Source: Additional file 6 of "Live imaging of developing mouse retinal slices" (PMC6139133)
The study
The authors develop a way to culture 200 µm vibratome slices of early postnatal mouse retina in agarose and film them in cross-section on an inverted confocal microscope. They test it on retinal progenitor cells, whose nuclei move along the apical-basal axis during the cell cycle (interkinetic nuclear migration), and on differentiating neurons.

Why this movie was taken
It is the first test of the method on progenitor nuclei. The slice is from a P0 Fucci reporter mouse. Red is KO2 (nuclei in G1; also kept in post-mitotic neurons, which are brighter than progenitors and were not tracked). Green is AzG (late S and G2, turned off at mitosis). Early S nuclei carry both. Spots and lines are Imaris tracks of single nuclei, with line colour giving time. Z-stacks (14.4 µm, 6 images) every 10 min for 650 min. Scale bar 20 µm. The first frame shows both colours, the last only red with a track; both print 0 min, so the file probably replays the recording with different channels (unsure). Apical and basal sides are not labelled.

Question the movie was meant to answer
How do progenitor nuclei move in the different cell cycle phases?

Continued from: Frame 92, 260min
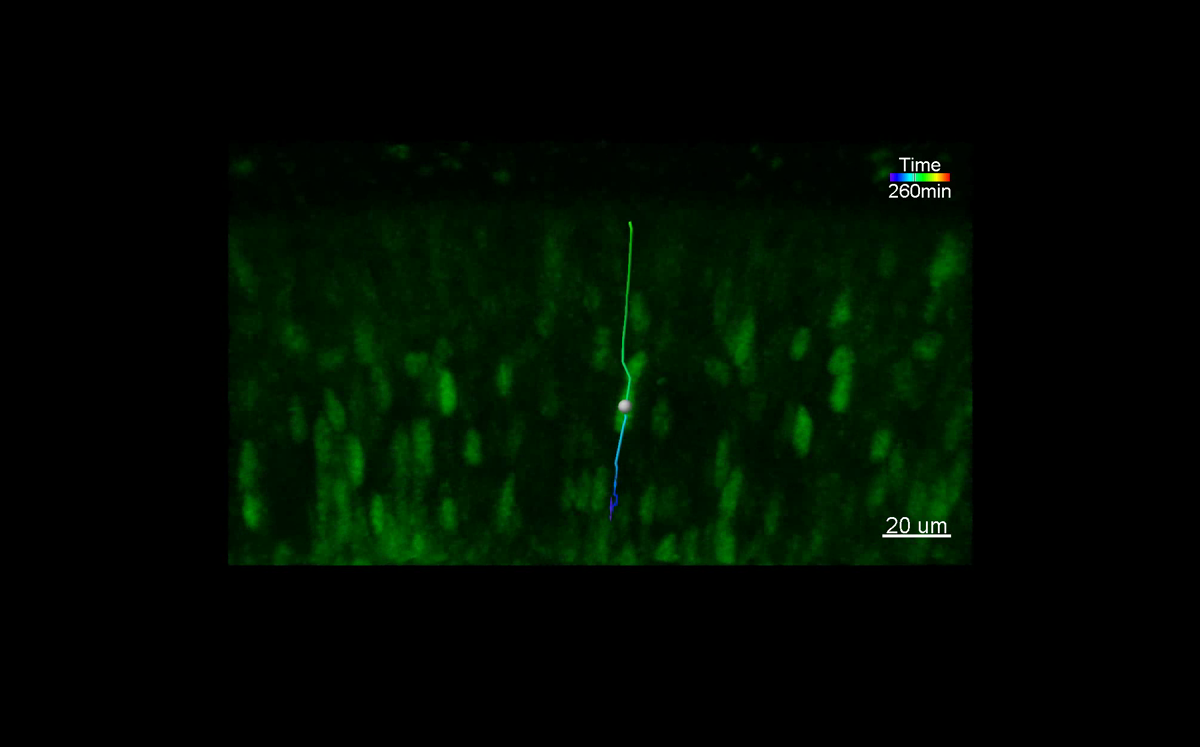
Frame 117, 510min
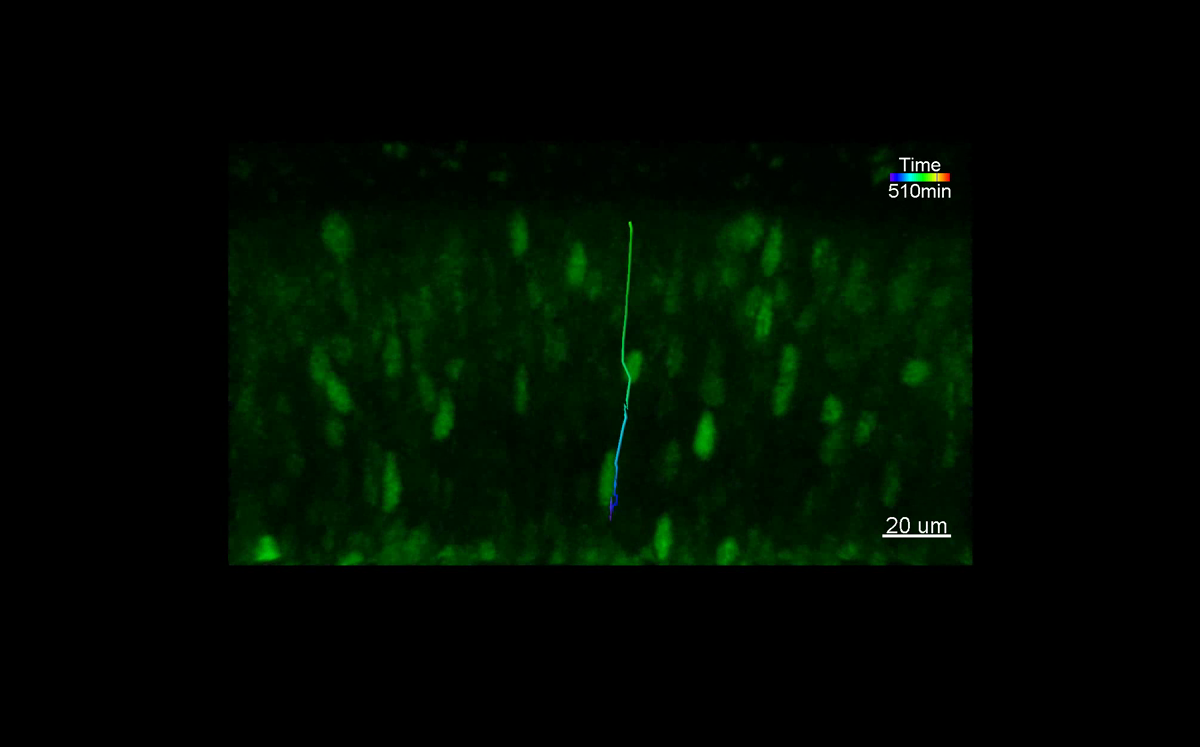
The tracked AzG-positive progenitor delivers its nucleus to the apical surface and rounds up, completing the creep-then-sprint pattern typical of G2. The nucleus gains about 9 µm from 260 to 300 min, then 25 µm by 340 (roughly 0.6 µm/min), including a pause at the end. It then climbs the last 18 µm by 360 at up to 1.1 µm/min. At 380 it is compact and rounded at the end of its path, and by 390 its AzG is gone. This sequence matches the nucleus I followed earlier and is what mitotic rounding followed by AzG destruction should look like. Only faint paired haze remains beside the endpoint at 390 to 400, so daughters stay unresolved.

A rounded body at the track's kink stays put throughout, strengthening the bleed-through reading for large KO2 neurons. The nucleus sidesteps about 2 µm there before accelerating, so the neuron may briefly impede it.

Other progenitors follow. One waits until 470 min, then climbs about 24 µm to the apical edge by 510, while another begins rising near the track's origin. The deep AzG pool thins markedly: nuclei leave faster than S-phase entry replaces them, perhaps because progenitors are exiting the cycle or culture slows entry. Bleaching explains little of it, since the remaining AzG nuclei are at least as bright as those at the start.

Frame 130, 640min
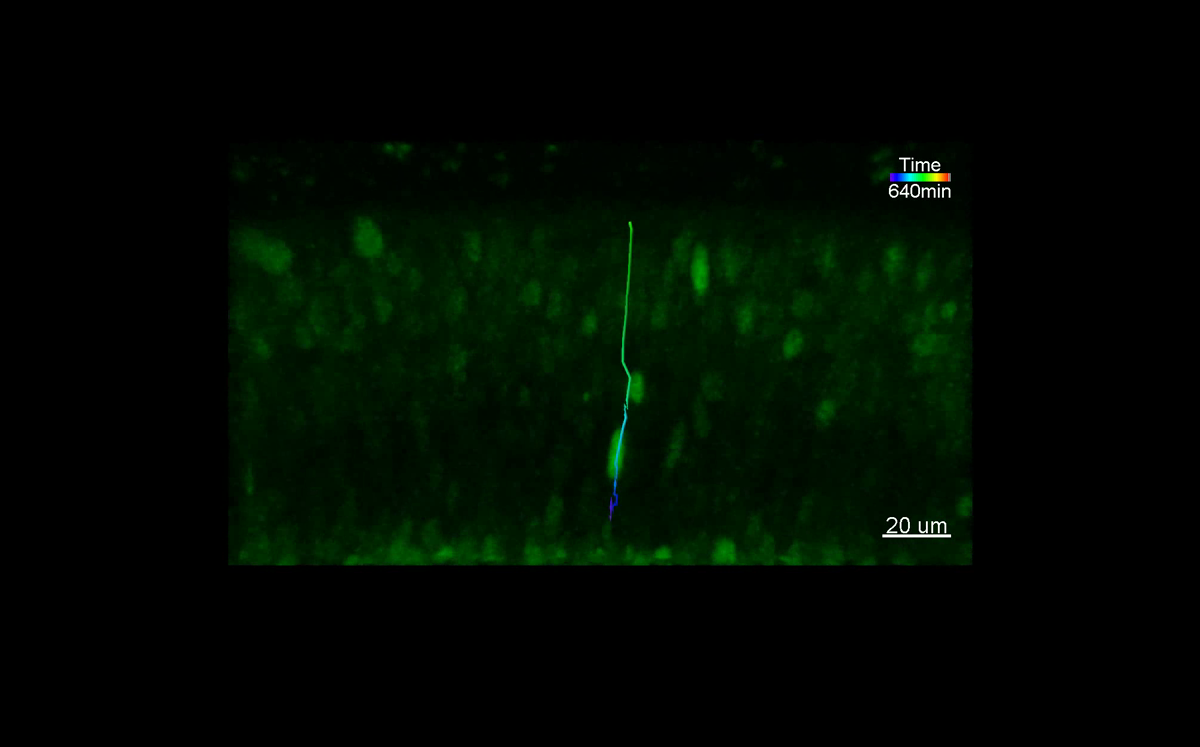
AzG-positive progenitors are emptying the deep retina, and some nuclei sprint only at the end of the trip. A nucleus near the amacrine band waits until 530 min, then climbs about 43 µm by 620 (roughly 0.5 µm/min) and another 10 µm by 630. At 640 an AzG nucleus lies 24 µm higher, near the edge. If it is the same one, the last step ran at about 2.4 µm/min. It is dimmer than the climbing nucleus, and a fainter companion beside that nucleus also disappears in this step, so the match remains tentative. A stronger force late in G2, or an easier path once neighbours have gone, could produce such a sprint.

A nucleus farther along the layer rises about 65 µm and reaches the edge by 620 beside another; by 640 one broad nucleus remains there. Meanwhile, the nucleus near the old track's origin rises only about 7 µm, mostly after 600 min, so release remains cell-specific.

The rounded body at the kink slides about 6 µm basally, so it is not strictly fixed, but it still fits a resettling KO2 neuron. I see few new AzG nuclei at depth, suggesting slow S-phase replenishment. Bleaching is a poor explanation, because the AzG nuclei that remain are among the brightest of the recording.

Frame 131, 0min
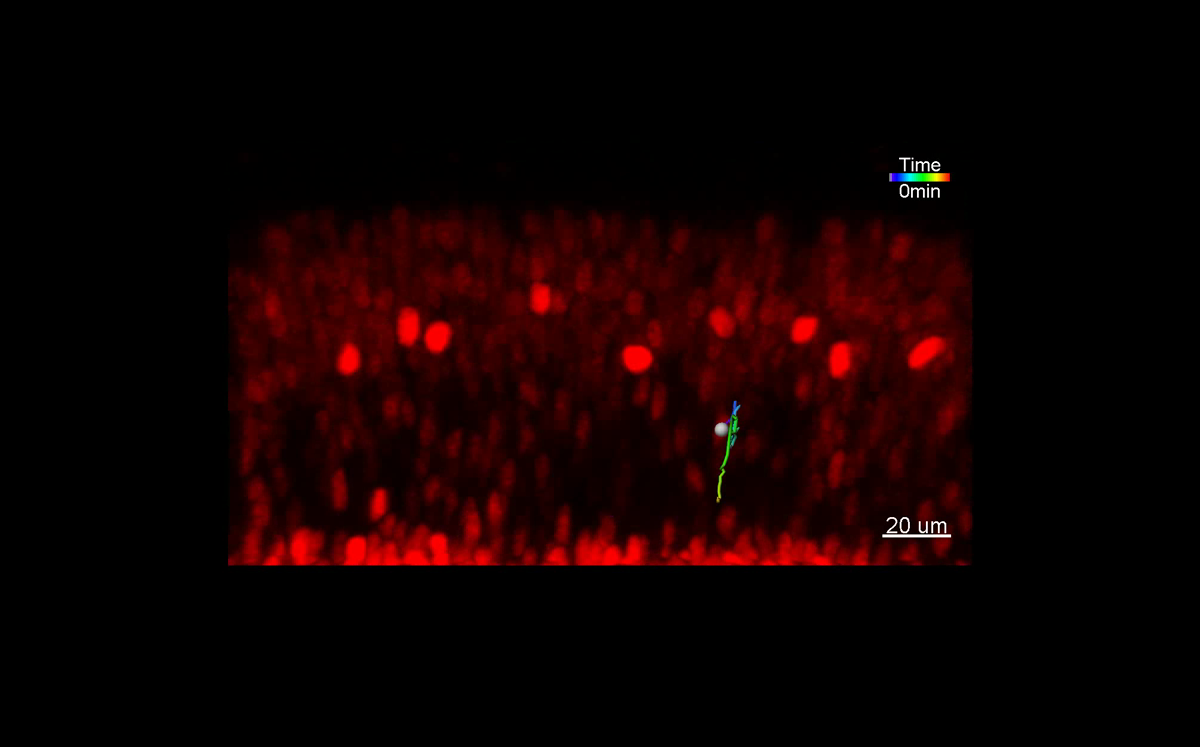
The recording has restarted with KO2 alone, so the loss of AzG nuclei is not a biological change. What remains are G1 progenitors and post-mitotic neurons. Dim KO2 nuclei pack the apical half, and slender, radially aligned ones are scattered through the sparser deep zone that AzG-positive S/G2 progenitors fill at this time. G1 nuclei thus span most of the depth, as expected if they leave the apical surface after mitosis and spread basally.

The drawn track previews one KO2 nucleus, presumably of a G1 progenitor, although young neurons can also be dim. It will first rise about 8 µm, jitter back and forth at mid-depth, then move basally, ending about 21 µm below its start. Its colours suggest hours of wandering before a later descent, unlike the straight G2 sprint of the AzG track. That fits displacement by crowded neighbours better than sustained active transport, though one track cannot decide. The exposed tip is already orange, so the path runs late into the recording.

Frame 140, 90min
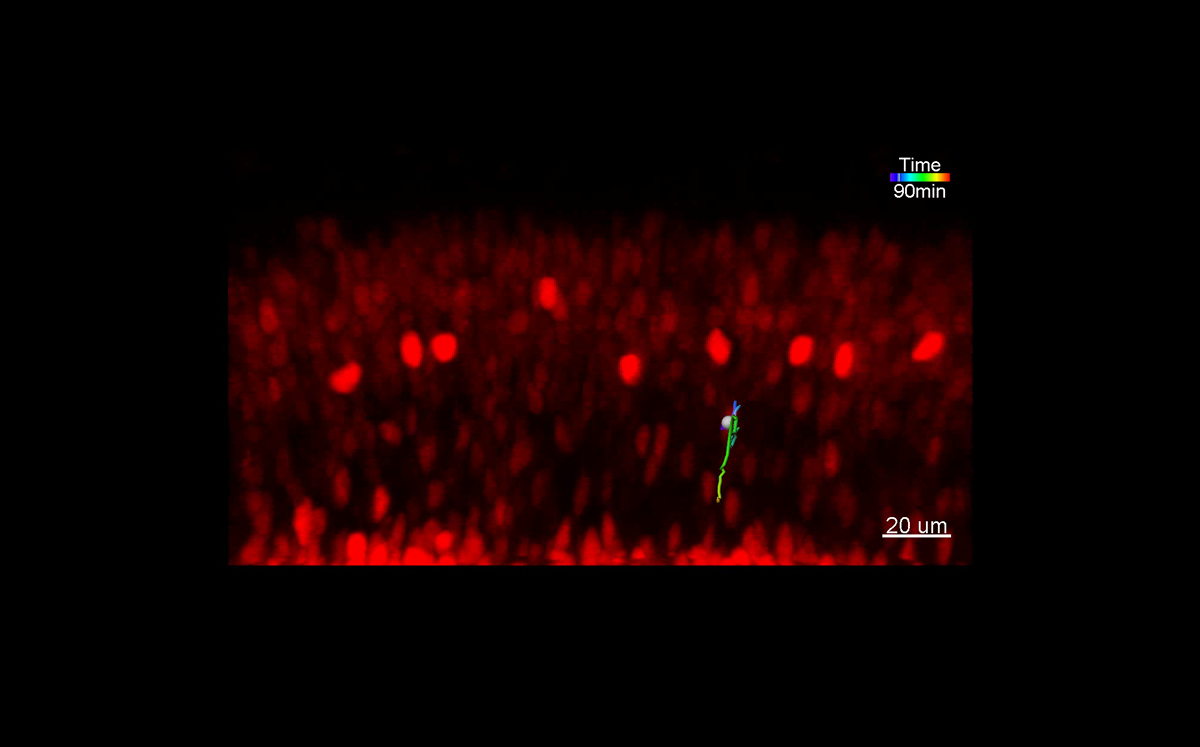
KO2-positive nuclei drift locally, without the sustained run seen in G2. The tracked nucleus, presumably a G1 progenitor, gains only about 2 µm apically in 90 min while shifting sideways by nearly as much, so no persistent radial pull is apparent. Other dim KO2 nuclei sink: one beneath the paired large neurons moves about 7 µm basally, and a pair farther along descends some 12 µm (roughly 0.1 µm/min). Slow, variable displacement fits G1 nuclei being pushed down as others move apically, although KO2 alone cannot exclude young neurons migrating basally.

Two brighter KO2 nuclei near the amacrine band climb several micrometres in the first 30 to 40 min, then slip back, while a dimmer nucleus between them barely moves. Their brightness suggests post-mitotic neurons, so they may not represent G1 behaviour. Most large KO2 neurons settle basally by 3 to 7 µm, but a few hold position or rise slightly, arguing against a uniform slice shift.

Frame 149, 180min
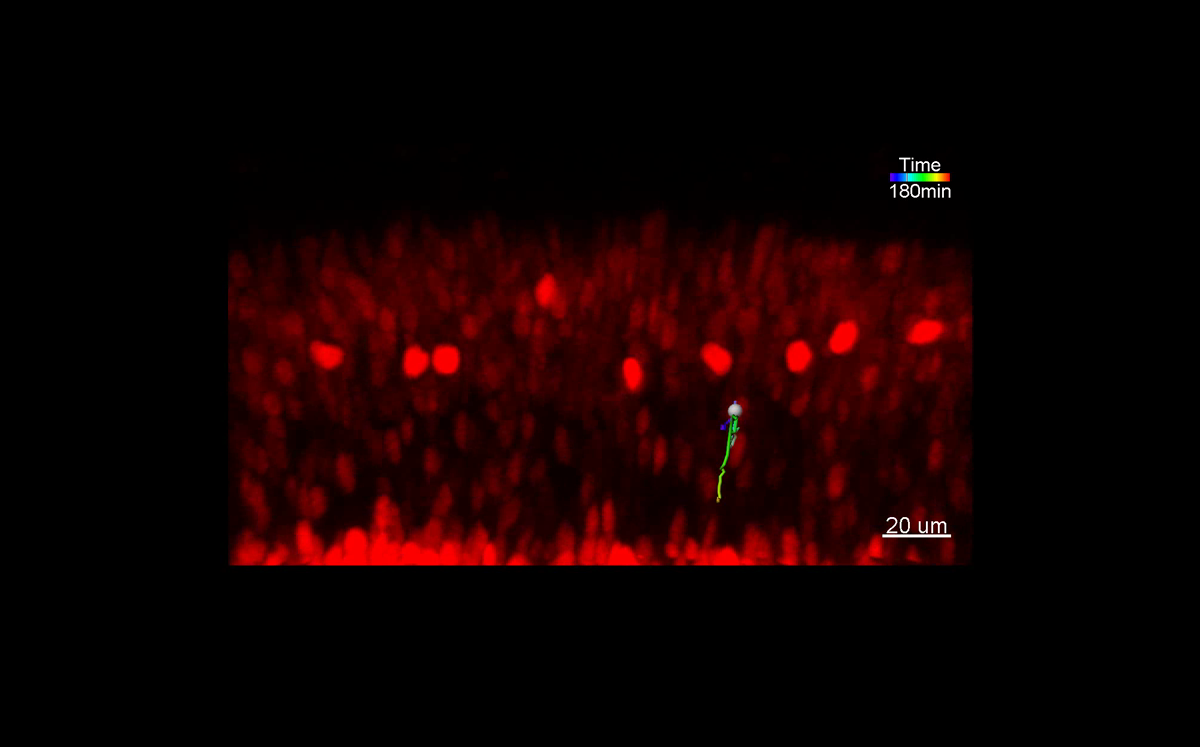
KO2-positive nuclei keep wandering with reversals, unlike AzG nuclei on their final run. The tracked nucleus, presumably a G1 progenitor, rises about 6 µm apically by 140 min, mostly after 100 min (roughly 0.1 µm/min), then slips back about 2 µm by 150 min and stays near there. This small excursion fits passive jostling in a crowded epithelium, although weak, intermittent motor pulling could look similar. Other dim KO2 nuclei mostly shift only a few micrometres, in either direction.

A brighter KO2 nucleus above the presumed amacrine band sinks roughly 7 µm between 100 and 120 min, partly rebounds, then merges visually with the band's upper edge, perhaps a young neuron settling there. The large KO2 neurons also move independently: the paired cells rise slightly, then sink about 7 µm after 120 min, while their neighbour climbs about 6 µm and slides sideways. Another gains most of its 6 µm rise between 140 and 160 min. These opposing shifts weaken the earlier impression of general basal settling and favour local repositioning.

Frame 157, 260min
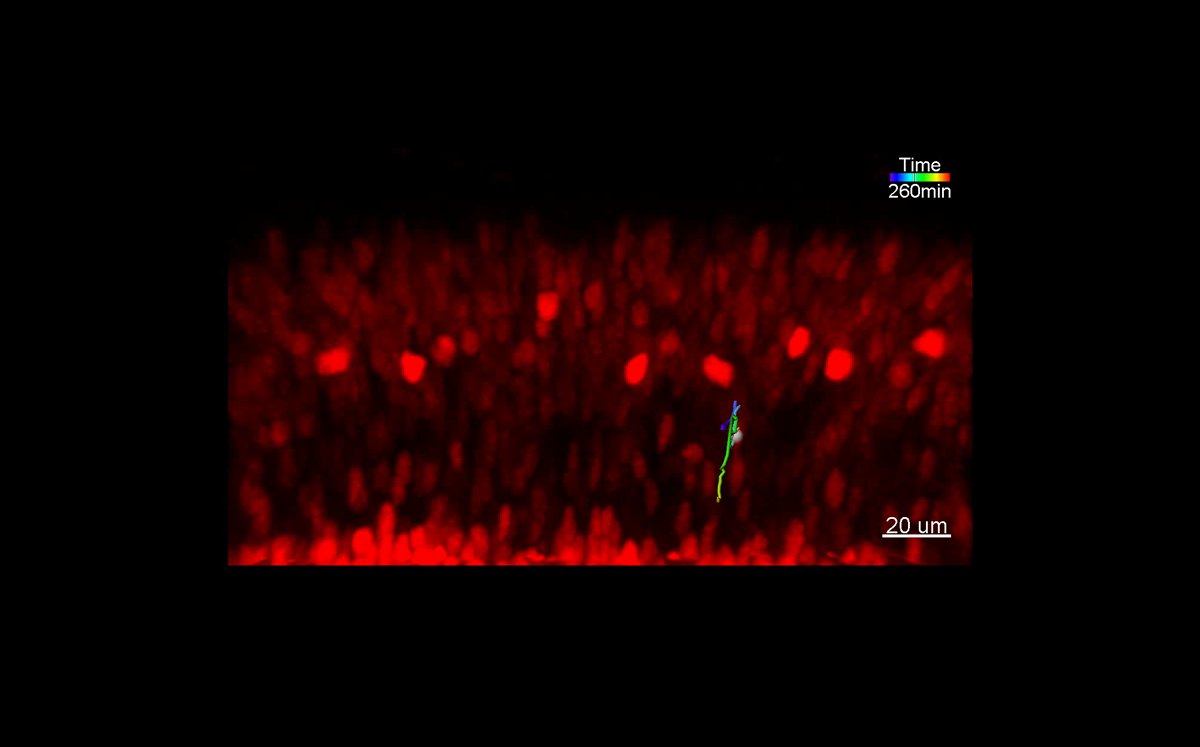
The tracked KO2 nucleus, presumably of a G1 progenitor, makes its first clear basal excursion but does not sustain it. It drops about 11 µm between 180 and 220 min, nearly 5 µm of that in the first 10 min, then pauses and climbs back 3 to 4 µm by 260. I should correct my contrast with G2: this step briefly reaches about 0.5 µm/min, within the range of AzG runs, so persistence separates the two better than speed. A reversing push fits jostling by passing nuclei, although brief motor pulling is possible, and another dim KO2 nucleus just basal to it leaves some risk of track confusion.

The large KO2 neurons again move independently. Two neighbours exchange relative depth, one rising about 4 µm while the other sinks roughly 8 µm and rounds up. The most apical one descends 4 to 5 µm. One of the paired neurons dims sharply by 260, probably leaving the imaged volume, since post-mitotic neurons should retain KO2.

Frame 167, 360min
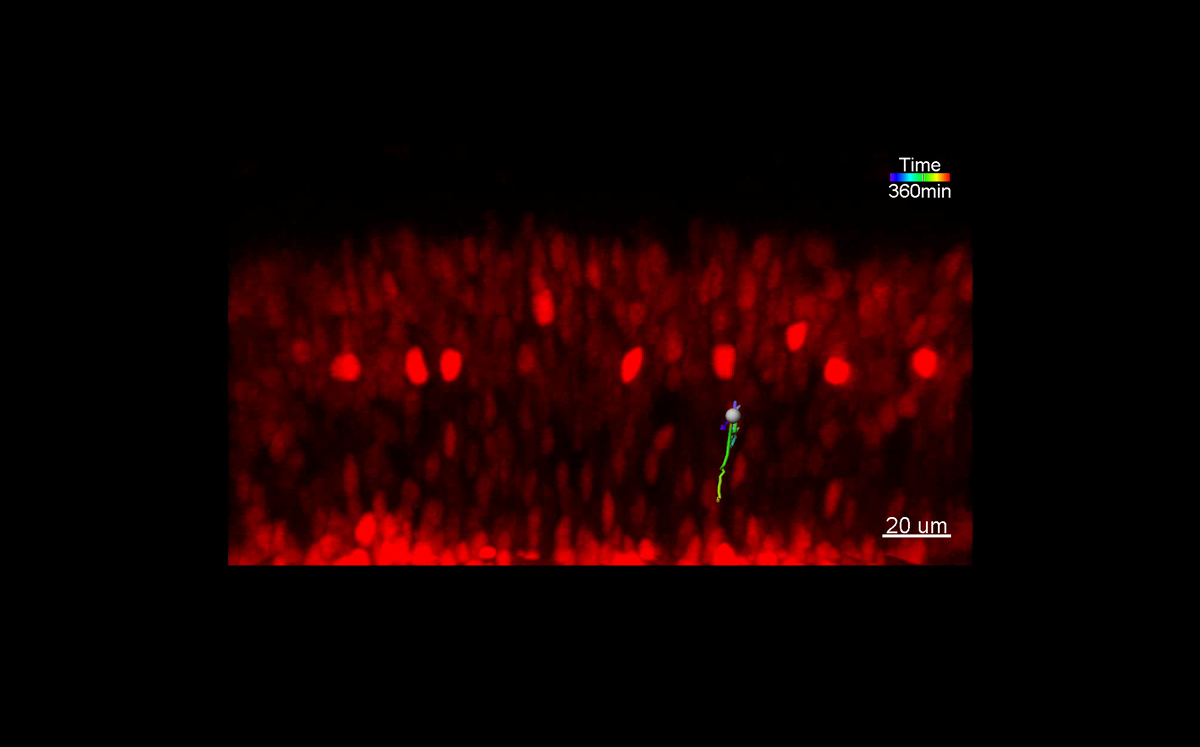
The tracked KO2 nucleus, presumably in a G1 progenitor, undoes its basal excursion, so wandering still outweighs directed travel. It wavers by only 2 to 3 µm until 330 min, jumps about 4 µm apically by 340 (0.4 µm/min), then stops near its 180 min depth. A brief, reversible step fits pushing by neighbours better than the persistent transport inferred in G2, although short motor bursts remain possible. Its long basal descent, about 25 µm of path, is still to come.

The paired KO2 neuron that dimmed by 260 apparently brightens again from about 300 and is clearly bright by 320, within about 2 µm of the depth where it dimmed; it then sinks another 4 to 5 µm by 360. This supports movement out of and back into the imaged volume rather than death.

The large KO2 neurons converge on a common depth: one sinks about 5 µm while changing from laterally broad to radially elongated and then rounded, and others shift 2 to 3 µm from either side. If they are horizontal cells, they may be settling into their layer, but two remain more apical.

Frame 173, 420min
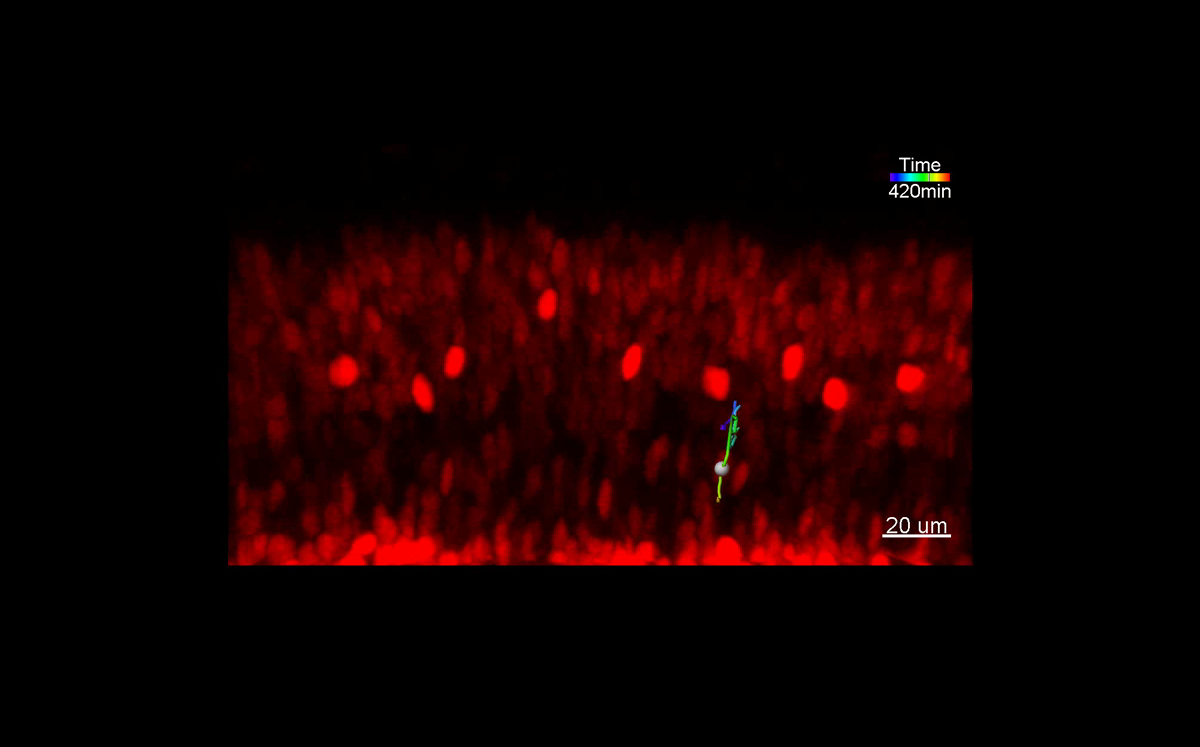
The tracked KO2 nucleus, presumably in a G1 progenitor, finally makes a sustained basal move, as expected when a nucleus leaves the apical half before S phase. It descends about 16 µm between 360 and 420 min, peaking near 0.45 µm/min from 370 to 390, then slowing and stopping by 410 to 420, without reversal. That weakens persistence as a simple divider between G1 and G2. After hours of wandering, the run could reflect room opening basally as AzG nuclei leave, displacement by neighbours, or a late motor push.

Four large KO2 neurons on this side also sink 5 to 7 µm, so local tissue movement may contribute. Yet a dim KO2 nucleus beside the track's deeper part shifts only about 2 µm, so the descent is not a bulk shift of the slice. Elsewhere, one paired neuron drops about 8 µm while its partner holds, so the neurons' earlier convergence on one depth was temporary.

